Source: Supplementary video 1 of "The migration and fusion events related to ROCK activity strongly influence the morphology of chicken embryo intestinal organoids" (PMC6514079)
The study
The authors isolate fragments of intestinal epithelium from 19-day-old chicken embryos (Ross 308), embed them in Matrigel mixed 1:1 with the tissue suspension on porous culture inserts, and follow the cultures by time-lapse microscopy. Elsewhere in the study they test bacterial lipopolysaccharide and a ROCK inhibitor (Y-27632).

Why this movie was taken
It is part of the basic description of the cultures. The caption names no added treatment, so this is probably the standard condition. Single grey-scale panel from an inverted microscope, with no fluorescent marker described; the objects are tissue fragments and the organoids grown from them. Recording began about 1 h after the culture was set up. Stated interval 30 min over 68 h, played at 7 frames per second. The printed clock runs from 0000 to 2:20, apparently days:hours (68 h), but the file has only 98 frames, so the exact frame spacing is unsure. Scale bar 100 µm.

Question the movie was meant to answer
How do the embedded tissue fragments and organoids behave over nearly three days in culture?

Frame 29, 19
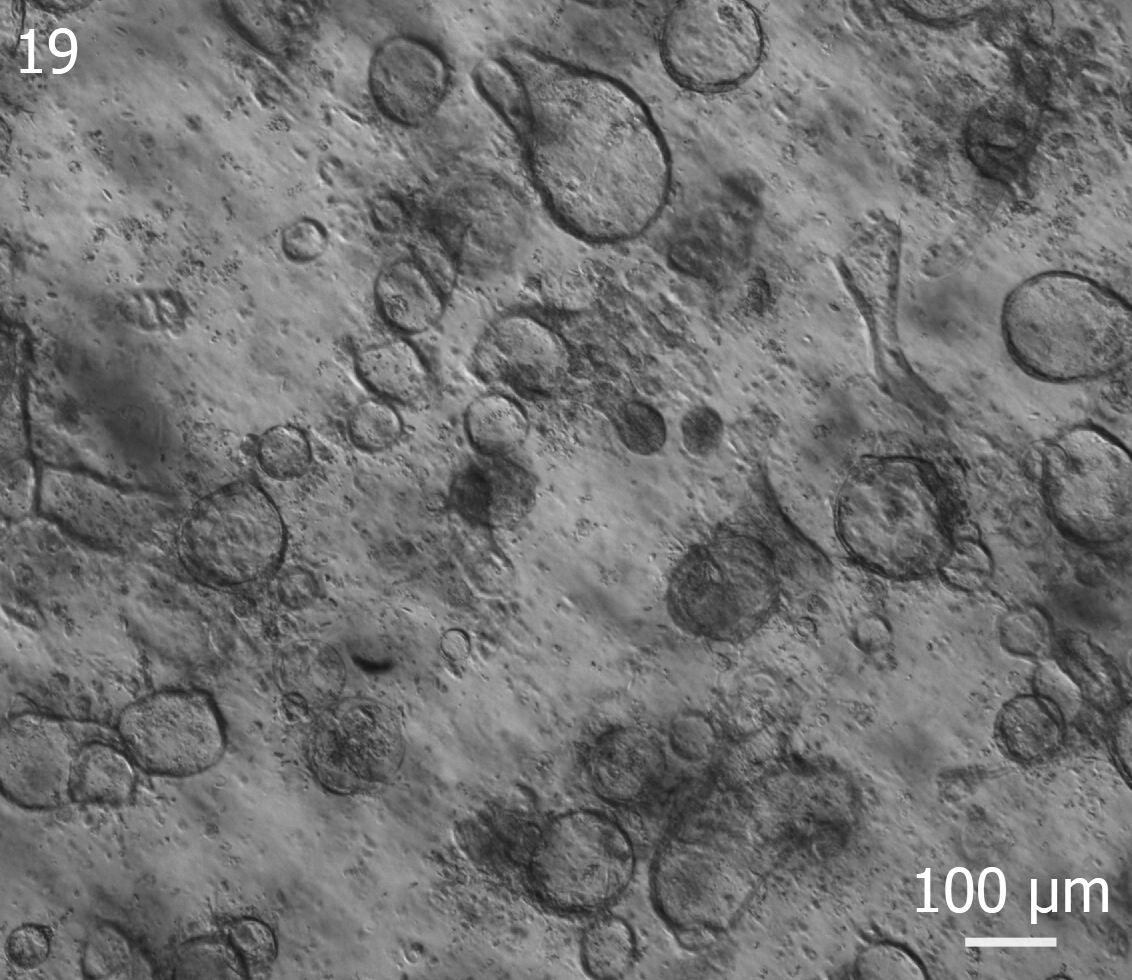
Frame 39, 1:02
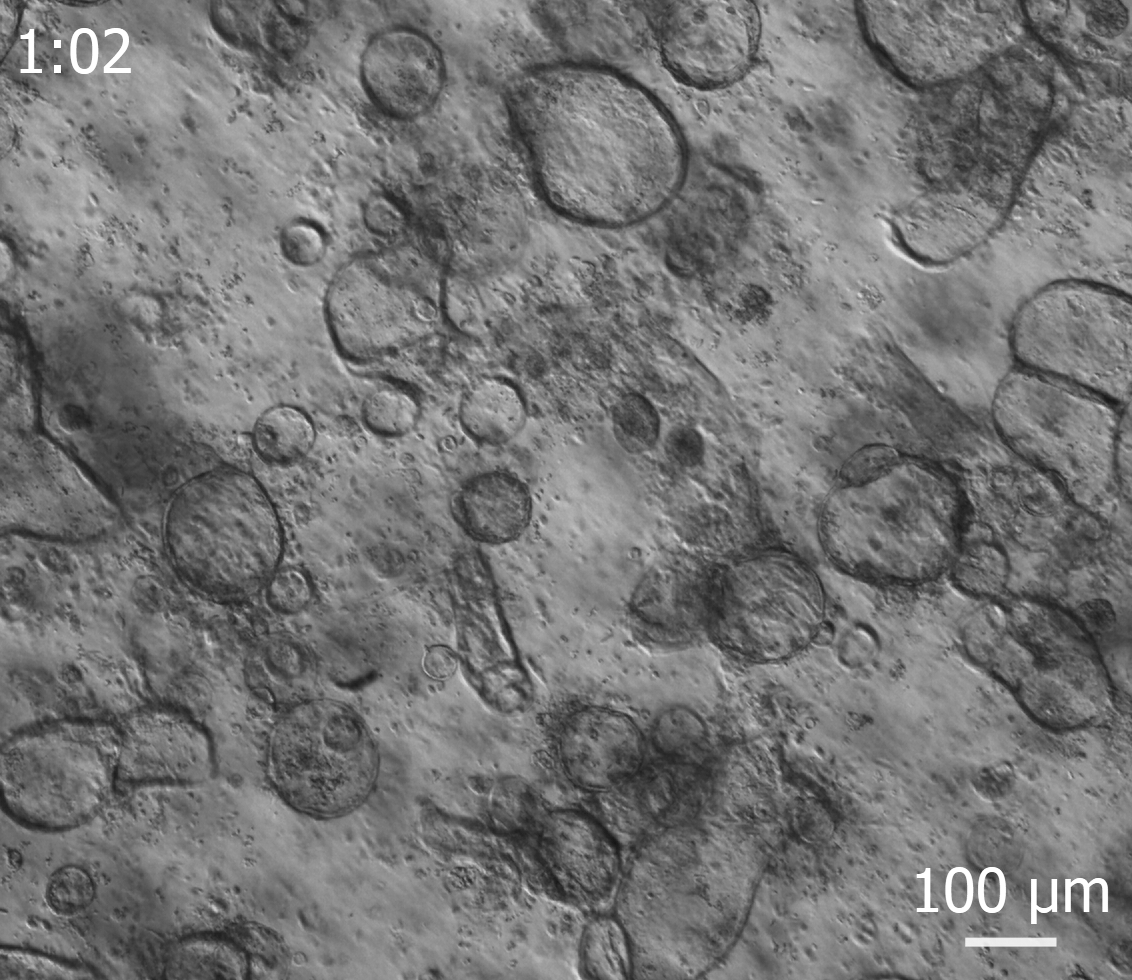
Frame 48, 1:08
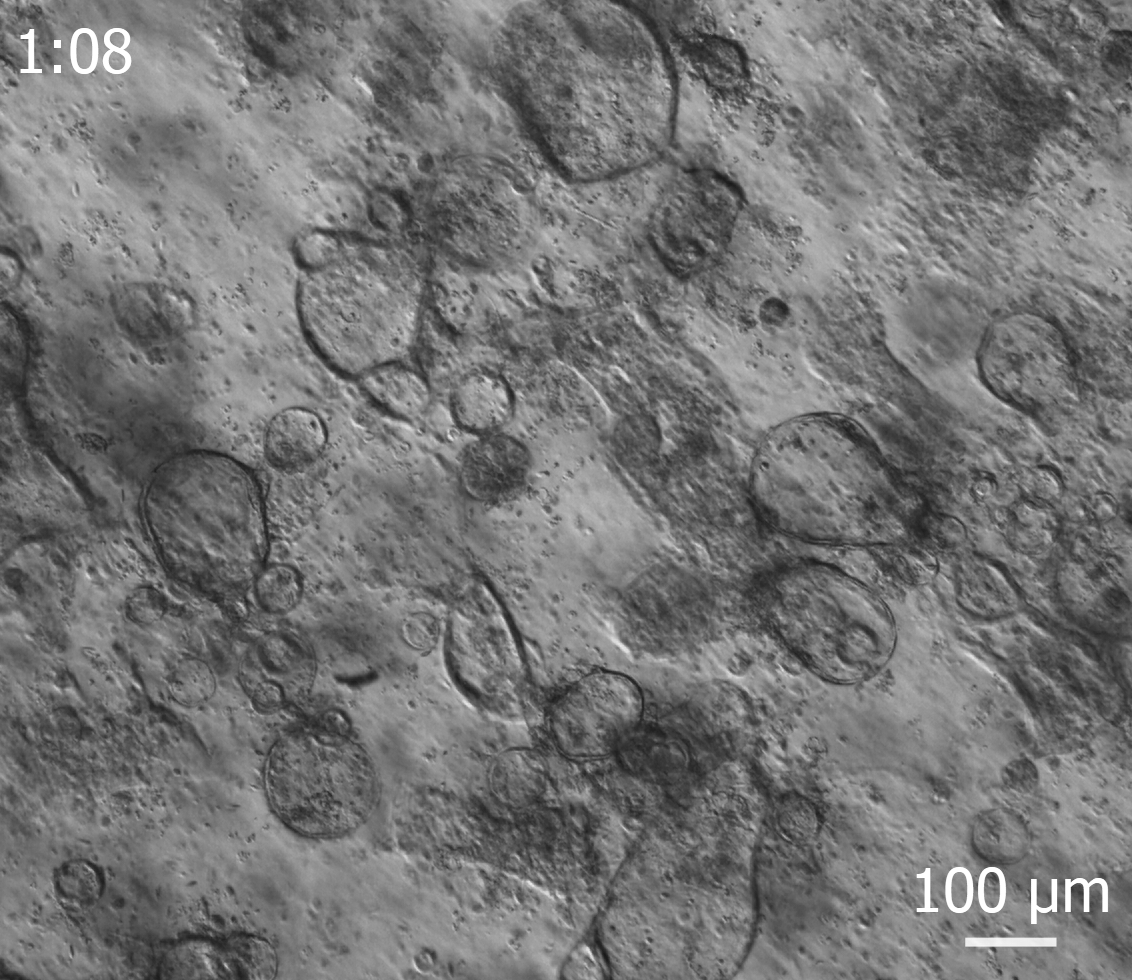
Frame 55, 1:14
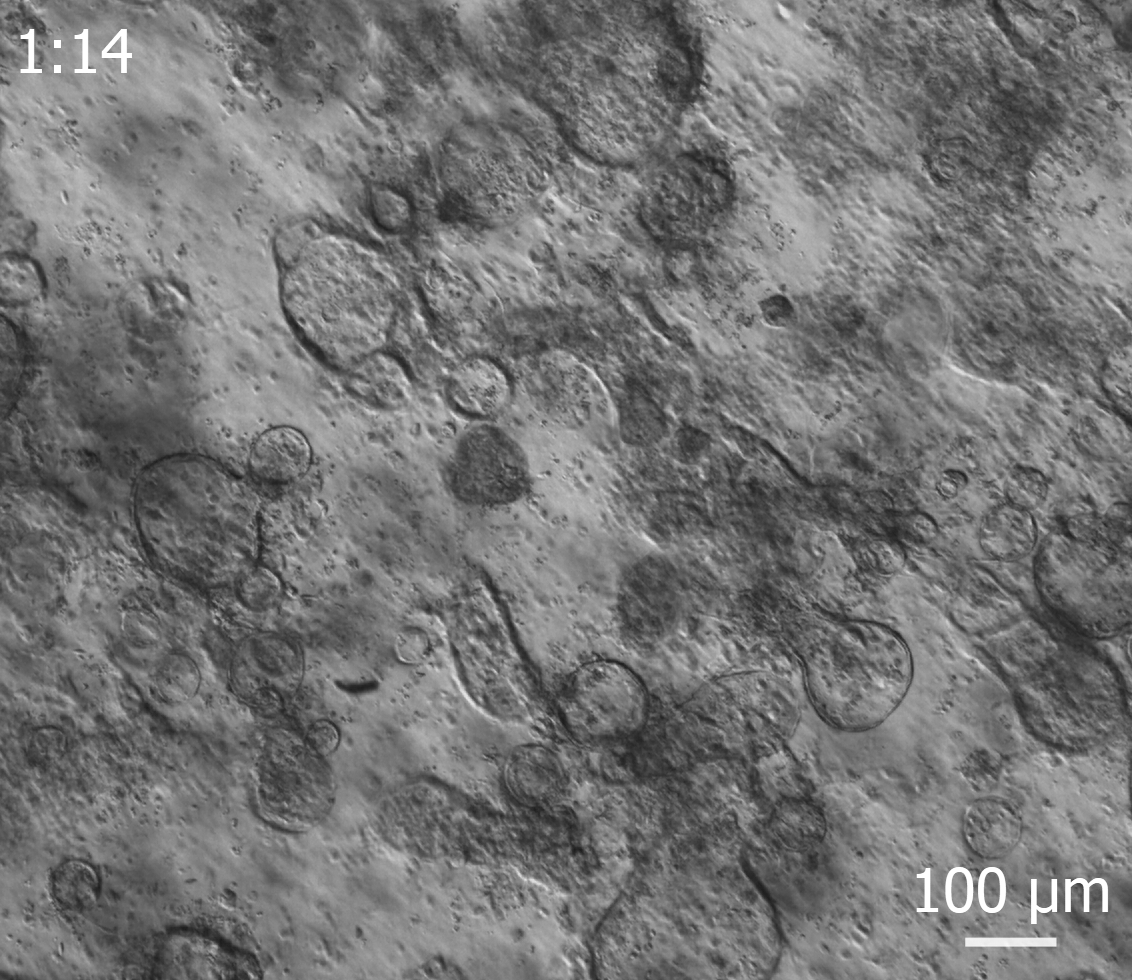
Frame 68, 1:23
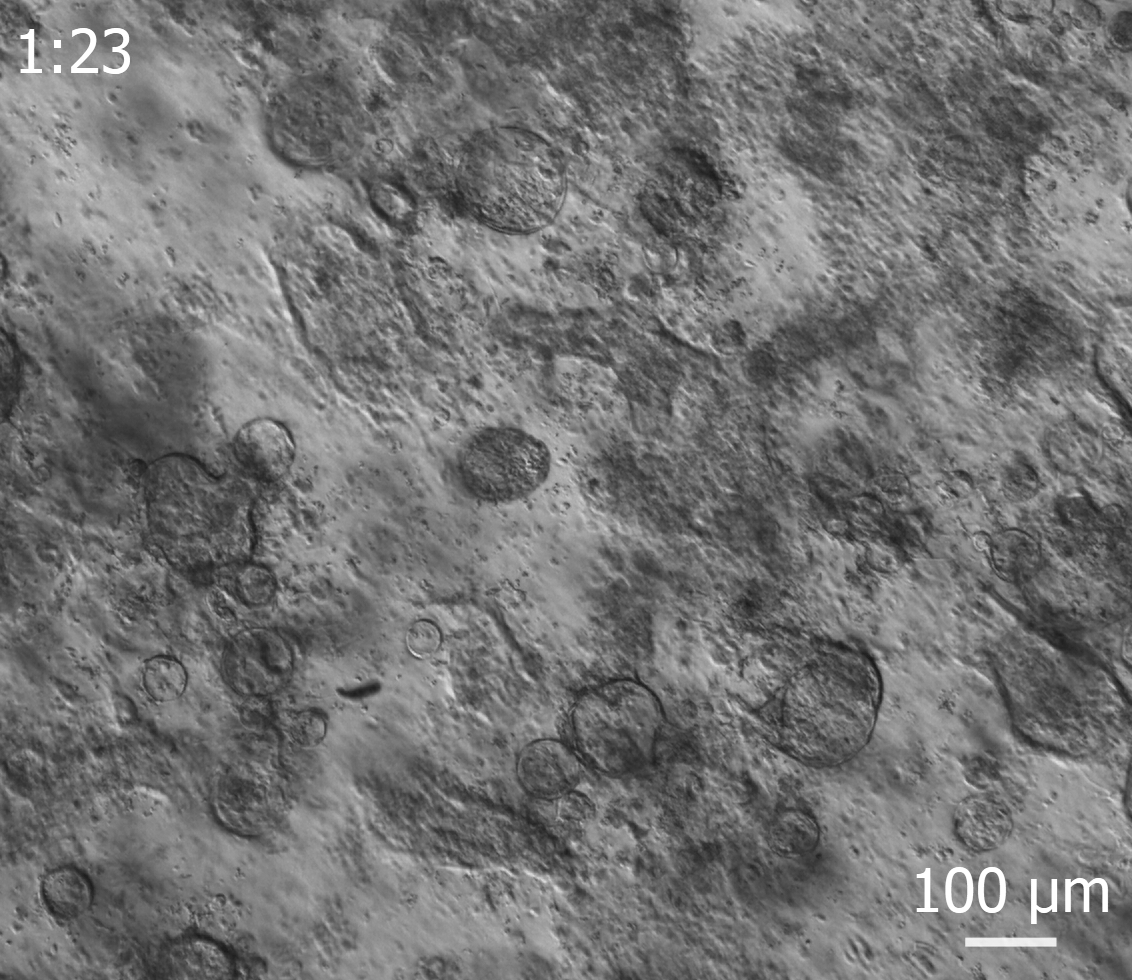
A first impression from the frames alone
Cells left behind by a migrating sphere form a tube, then a cyst, open, and close again at the same place. A strand trailing the dark sphere gains two walls and a terminal knob (frames 31-39), separates, and widens into a spindle cyst (frames 42-48). It thins and loosens to an arc by about 1:23. By frames 86-98 a small closed cyst with a wall stands at nearly the same position. The notes describe these as separate events. Read as one history, a piece shed by traction goes through a complete cycle of lumen formation, loss and re-formation while its parent sphere never shows a lumen. Inference: the ability to form a lumen may be divided unequally between tail and core.

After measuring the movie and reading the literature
Two tissue fragments form an organoid that reseals
In one case, the hollow body behind a moving organoid was not mainly shed by it: it grew from small fragments already lying in the gel, briefly joined the passing organoid, parted from it, lost most of its outline and later appeared again as a smaller closed ball.

The first reader saw one history: a migrating sphere sheds a tail, and the tail makes a lumen, loses it and makes it again. Two limits come first. This is one object, and unlabelled single-plane bright field cannot show whether cells mixed or whether a lumen was truly lost.

Where the tail came from. Two small fragments trace back to the first frame, near (439,532) and (479,624), and are separate at frames 8-13, before the sphere arrives. The sphere passes at frames 14-17 and its trailing edge becomes continuous with the upper fragment. The lower one stays isolated: in all 11 frames 18-28 the texture of the gap is close to that of empty gel, and it doubles at frames 29-30 when the two join. The terminal knob is thus an older neighbour. By frames 39-40 the strand is free of the sphere. The authors track the two separately: Fig. 1a, made from this movie, numbers the sphere 1 and the strand 6. The sphere may still have contributed cells to the upper part.

What happened next. The strand widens into a spindle cyst and then fades. The west wall goes at about frames 64-82 and returns; the east wall is weakest at frame 70, and at frame 69 nearly the whole outline is gone. A smaller closed cyst stands there at the end. A neighbouring ring stays sharp and the field hardly drifts. The late cyst is therefore probably the same body, with the link weakest at frames 69-72. Flattening partly out of plane remains possible.

The sphere is not a lumen-free control. It has a dark rim around a paler centre at frames 36-44. Its area drops by 13-28% between frames 68 and 69, and by 41-43% from 78 to 82, depending on threshold. That suggests a fluid-containing body, which is inference. The idea of unequal inheritance loses both supports.

Is it common? Of two neighbouring cysts inspected in this movie, one lost its outline and became round again, and one dispersed. None of three other movies shows the whole sequence; two show parts, and the third was seen only at low magnification.

Literature. Sudden collapse and re-expansion, with fusion and migration, are documented in pancreas-derived and cholangiocarcinoma organoids (PMC7903752). The source paper reports fusion and migration but stops tracking this object at 23 h. What remains is one example of brief contact, separation and apparent resealing, of a known kind.

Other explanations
1. Shed by traction from the sphere as the main origin: about 8%. For: the strand is continuous with the sphere at frames 31-38, and the sphere has its own trail at 14-22. Against: both fragments trace to frame 1, the gap is at gel level in 11 of 11 frames before joining, and the paper tracks the object separately.
2. The late cyst is a neighbour that moved in: about 8%. For: the outline nearly vanishes at frames 69-72. Against: the east wall and north band lead continuously into the late cyst, and the small ring nearby remains separate.
3. The opening is only flattening or movement out of the focal plane: about 35%, compatible with the best explanation. For: single-plane bright field, and a faint east wall persists. Against: the neighbouring ring stays sharp and the closed cyst is smaller.
4. Unequal inheritance of lumen-forming ability: about 3%. No lineage or marker test exists; shedding fails and the sphere is rimmed and changes size.

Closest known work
Nearest: PMC7903752 (opened by keyword passages). Pancreas and cholangiocarcinoma organoids inflate, collapse suddenly and expand again ('size oscillation'), and also migrate, rotate and fuse; rupture by pressure is modelled. What is left as new: one chicken intestinal example in which a fragment-built tube joins and leaves a migrating organoid, fades and closes smaller.
PMC6514079 (source, opened): same movie; independent tracks, migration and fusion; later fate of this object not described. It cites a human gastric spheroid study (Sebrell 2018) for rupture, rotation and fusion; I did not read that study.
PMC6021282 (opened by keyword passages): chicken embryo intestinal organoids in hanging drops grow and fuse; no cycle of lumen loss in the passages read.
PMC12238380 and PMC12807866 (abstracts only): lumen fusion, pressure and permeability in other epithelia.

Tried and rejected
General defocus or drift: rejected; movement of this one body out of plane not rejected. Neighbour replacement: unlikely. Shedding as main origin: rejected. Sphere as a lumen-free control: not usable. Discarded measurements: the sphere track in a check (locked on to debris), sphere areas in several frames after 86 in a check (low solidity), and frame 66 at the strictest threshold in a check (1668 px, a segmentation failure). Seven literature searches returned no paper on shed tails forming cysts or on a fused tube resealing.

